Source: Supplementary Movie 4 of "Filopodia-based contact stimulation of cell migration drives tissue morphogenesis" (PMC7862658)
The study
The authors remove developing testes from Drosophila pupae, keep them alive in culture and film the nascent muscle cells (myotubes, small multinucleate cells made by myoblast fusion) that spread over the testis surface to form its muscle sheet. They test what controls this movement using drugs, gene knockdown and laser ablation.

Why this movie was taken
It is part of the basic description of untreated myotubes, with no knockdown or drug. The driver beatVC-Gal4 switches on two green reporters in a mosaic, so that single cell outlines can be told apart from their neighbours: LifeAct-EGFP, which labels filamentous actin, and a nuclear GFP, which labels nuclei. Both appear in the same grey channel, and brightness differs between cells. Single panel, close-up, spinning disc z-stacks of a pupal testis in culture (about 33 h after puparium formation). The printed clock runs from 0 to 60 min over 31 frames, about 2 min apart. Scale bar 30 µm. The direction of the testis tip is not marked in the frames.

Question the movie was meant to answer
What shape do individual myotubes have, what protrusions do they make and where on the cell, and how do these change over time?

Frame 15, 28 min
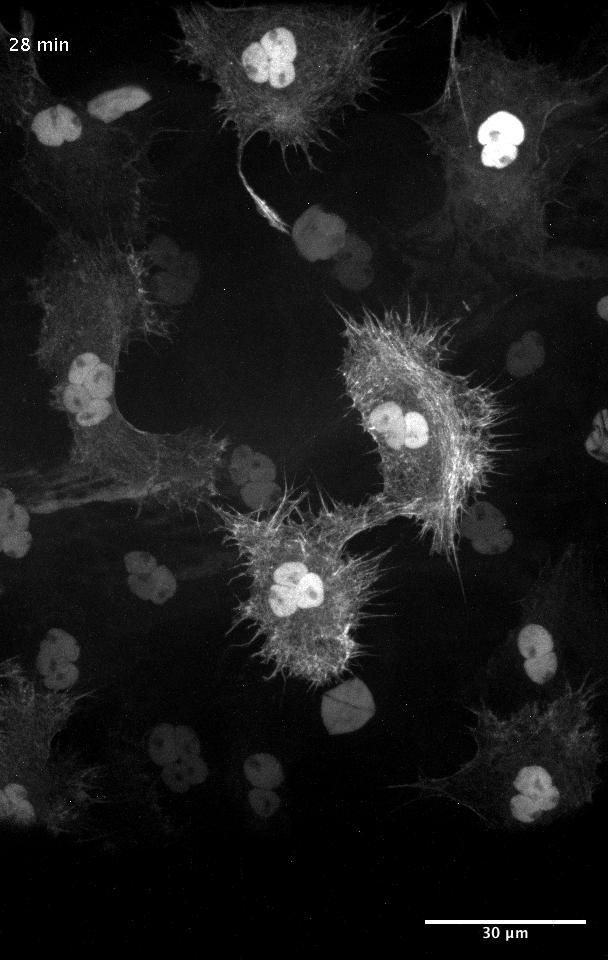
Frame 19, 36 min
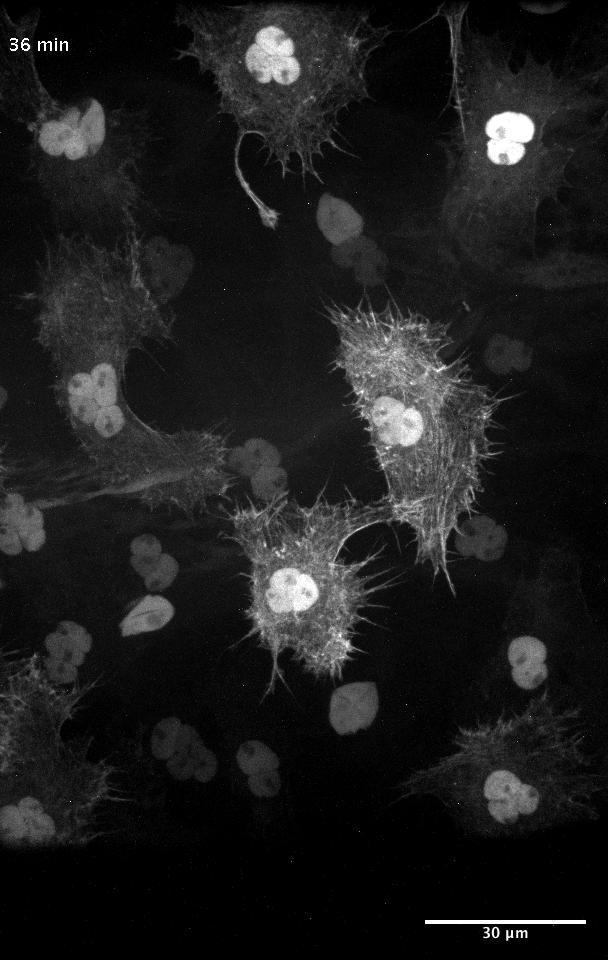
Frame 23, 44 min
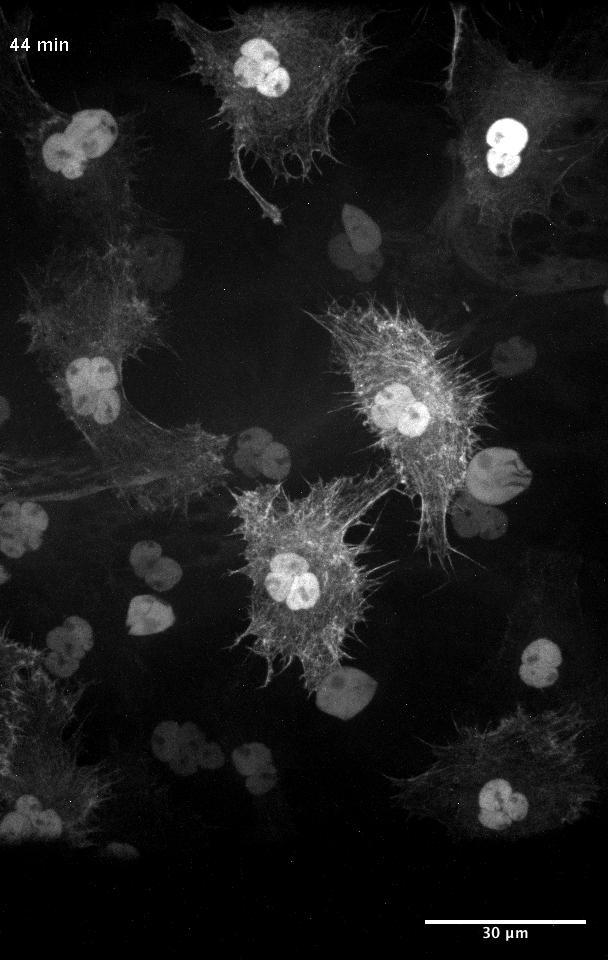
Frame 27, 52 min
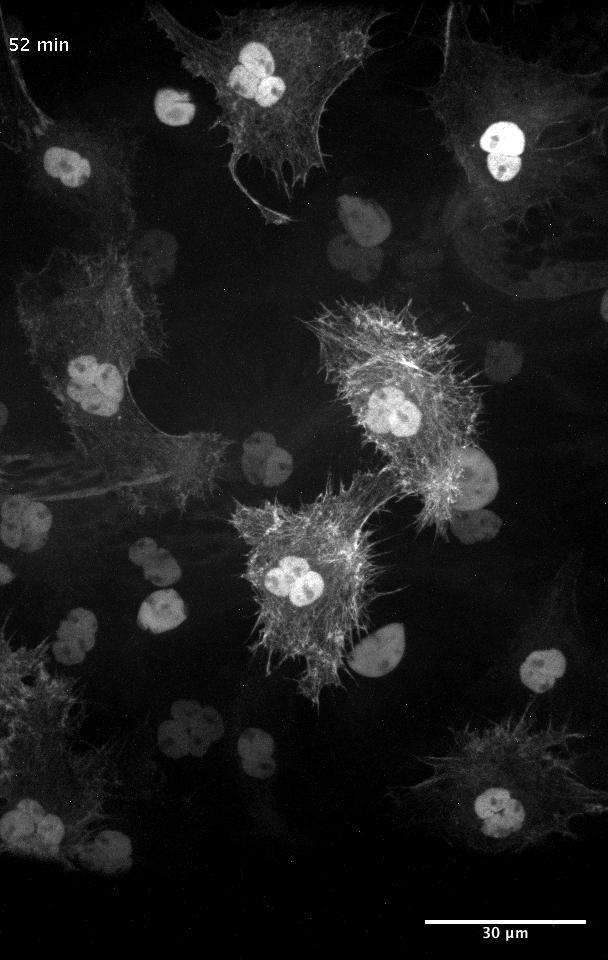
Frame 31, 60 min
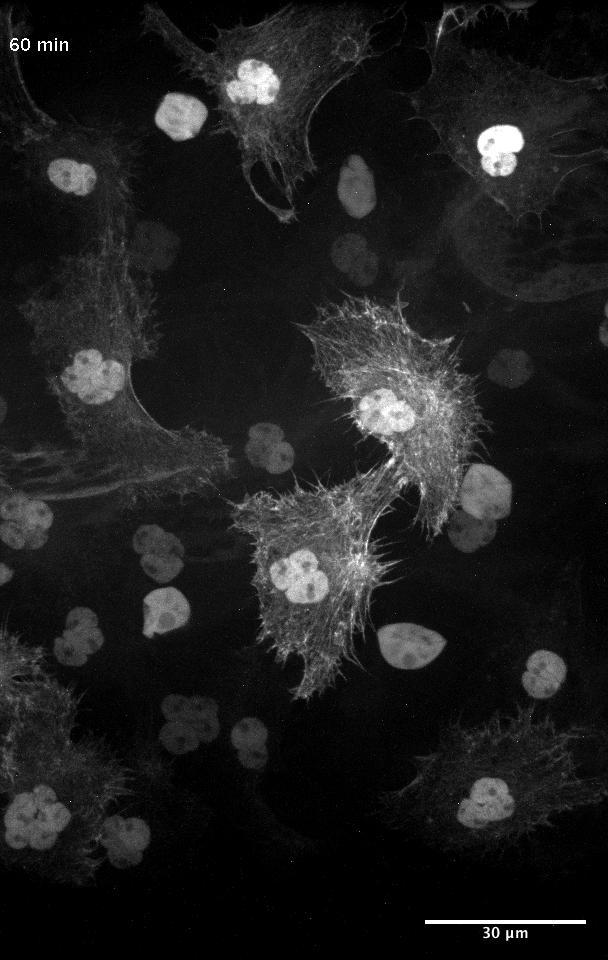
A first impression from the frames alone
A ring of LifeAct puncta about 4 µm across flickers once, then reassembles and lasts at least 10 min. Seen: puncta form a small ring at 38 min, break up, then form a ring again by 50 min that persists to 60 min while nearby filopodia turn over between frames. Its centre is as bright as cytoplasm, so it is not a plain hole. The same flank changes from spiky to smooth around this time. Inference: a podosome-like rosette anchoring a tensed edge, a collar around an object pressing on the cell, or an early fusion or invasion structure. No other labelled cell shows a comparable ring.

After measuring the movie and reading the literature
A small actin ring grows near cell edge
In one of about seven labelled muscle precursor cells in one film, a bright actin spot near the edge turned over about 20 minutes into a beaded ring about 4 micrometres wide that lasted until the film ended; what the ring is remains untested.

What cannot be decided comes first: with one projected grey channel and one event, neither the identity of the ring nor any link to the smooth cell edge can be tested. The deciding tests (z-slices, adhesion and membrane markers, more testes) could not be run.

What is seen holds up. In 1 of about 7 labelled myotubes, LifeAct puncta form a ring about 4 µm across near the cell edge in all six frames from 50 to 60 min. The fitted diameter is 3.9-4.5 µm and 80-97% of the circumference stands out from both sides. The centre matches the cytoplasm immediately around it and is 2.4-8 times brighter than the ground outside the cell, so it is not an open hole. It is, however, dimmer than cytoplasm nearer the cell middle in four of six frames, which leaves room for local thinning.

The history differs from the first reading. A focus lies at the same place from about 30 min, followed by ragged rings of about 3 µm at 38 and 42-46 min, with collapse at 40 and 48 min. Interrupted growth describes it better than one flicker.

A detector tuned on this ring found no other candidate lasting six frames in the field; shorter ones that I cropped were nuclear rims and a filopodia-rich cell end. In single frames the ring does not stand out from all other spots, and two earlier detectors failed to isolate it. Persistence is what supports it. The one testable other movie, M3, showed none, a weak negative.

A podosome-like rosette and a collar round an unlabelled object are about equally plausible. The ring shifted less than the nuclei, but the nuclear measure is unreliable, so anchoring is a guess. Overlap of puncta from different depths remains possible. Fusion is unlikely: known fly fusion sites have an actin-rich centre, and no nucleus joined the cell.

In the parts of the paper read, filopodial adhesions, N-cadherin contacts and stretched actin-cable edges are described, so the smooth flank is expected. The ring was not found there, and the figure from this experiment leaves out this cell; supplementary figures and Figs 2, 4, 5 and 7 were not viewed. The nearest paper opened describes podosome rosettes of 5-20 µm in transformed fibroblasts. What remains new is one similar-looking, smaller ring in one fly testis myotube.

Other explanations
1. Actin collar round an unlabelled protrusion or object pressing on the cell, about 32%. For: mosaic labelling hides neighbours; centre dimmer than the reference box in 4 of 6 frames would fit local thinning. Against: no object seen. Not separable from the leading guess here.
2. Chance overlap of puncta at different depths, or an overlying cell, about 18%. For: projected stack, gaps, ragged stages, similar single-frame scores elsewhere. Against: six consecutive rings of 3.9-4.5 µm.
3. Fusion structure (FuRMAS), about 6%. For: ring-like contact structures exist in fly fusion. Against: their centre is actin-rich, here it is not; fusion starts on the genital disc at about 28 h; three clustered nuclei remain and none sits at the ring. An unlabelled partner without visible nucleus cannot be excluded.
4. Transcellular opening or closing hole, about 4%. Against: centre far above outside level in 6 of 6 frames.
5. Other, including a phagocytic cup, about 5%.

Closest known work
PMC5765046 (opened, passages) is nearest: podosome rosettes in Src-transformed fibroblasts; same: ring of actin-rich puncta, can arise de novo; differs: 5-20 µm, identified podosomes, transformed cells. New here: only that a similar-looking 4 µm ring occurs once in a fly testis myotube.
PMC8834112 (opened, passages): Drosophila fusion structures and testis muscles; differs by actin-rich centre.
PMC9560619 (abstract only): podosome rosettes round IgG discs.
PMC4546610 (abstract only): podosome-like actin focus in fusion.
PMC5769643, PMC4725342 (abstract openings only): testis myotubes; no ring mentioned there.

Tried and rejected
First ring fit without a minimum radius locked on to small pairs of puncta, in frames 27 and 30 as well. First whole-field score was dominated by filopodial bases and did not single out the ring. A slower version gave no output, probably timed out. The log-ratio version requiring similar inside and outside recovered the known ring. Rejected: open hole, hot pixel, duplicated frames, visible gain of a nucleus. One movie name was entered with the wrong extension, then opened.

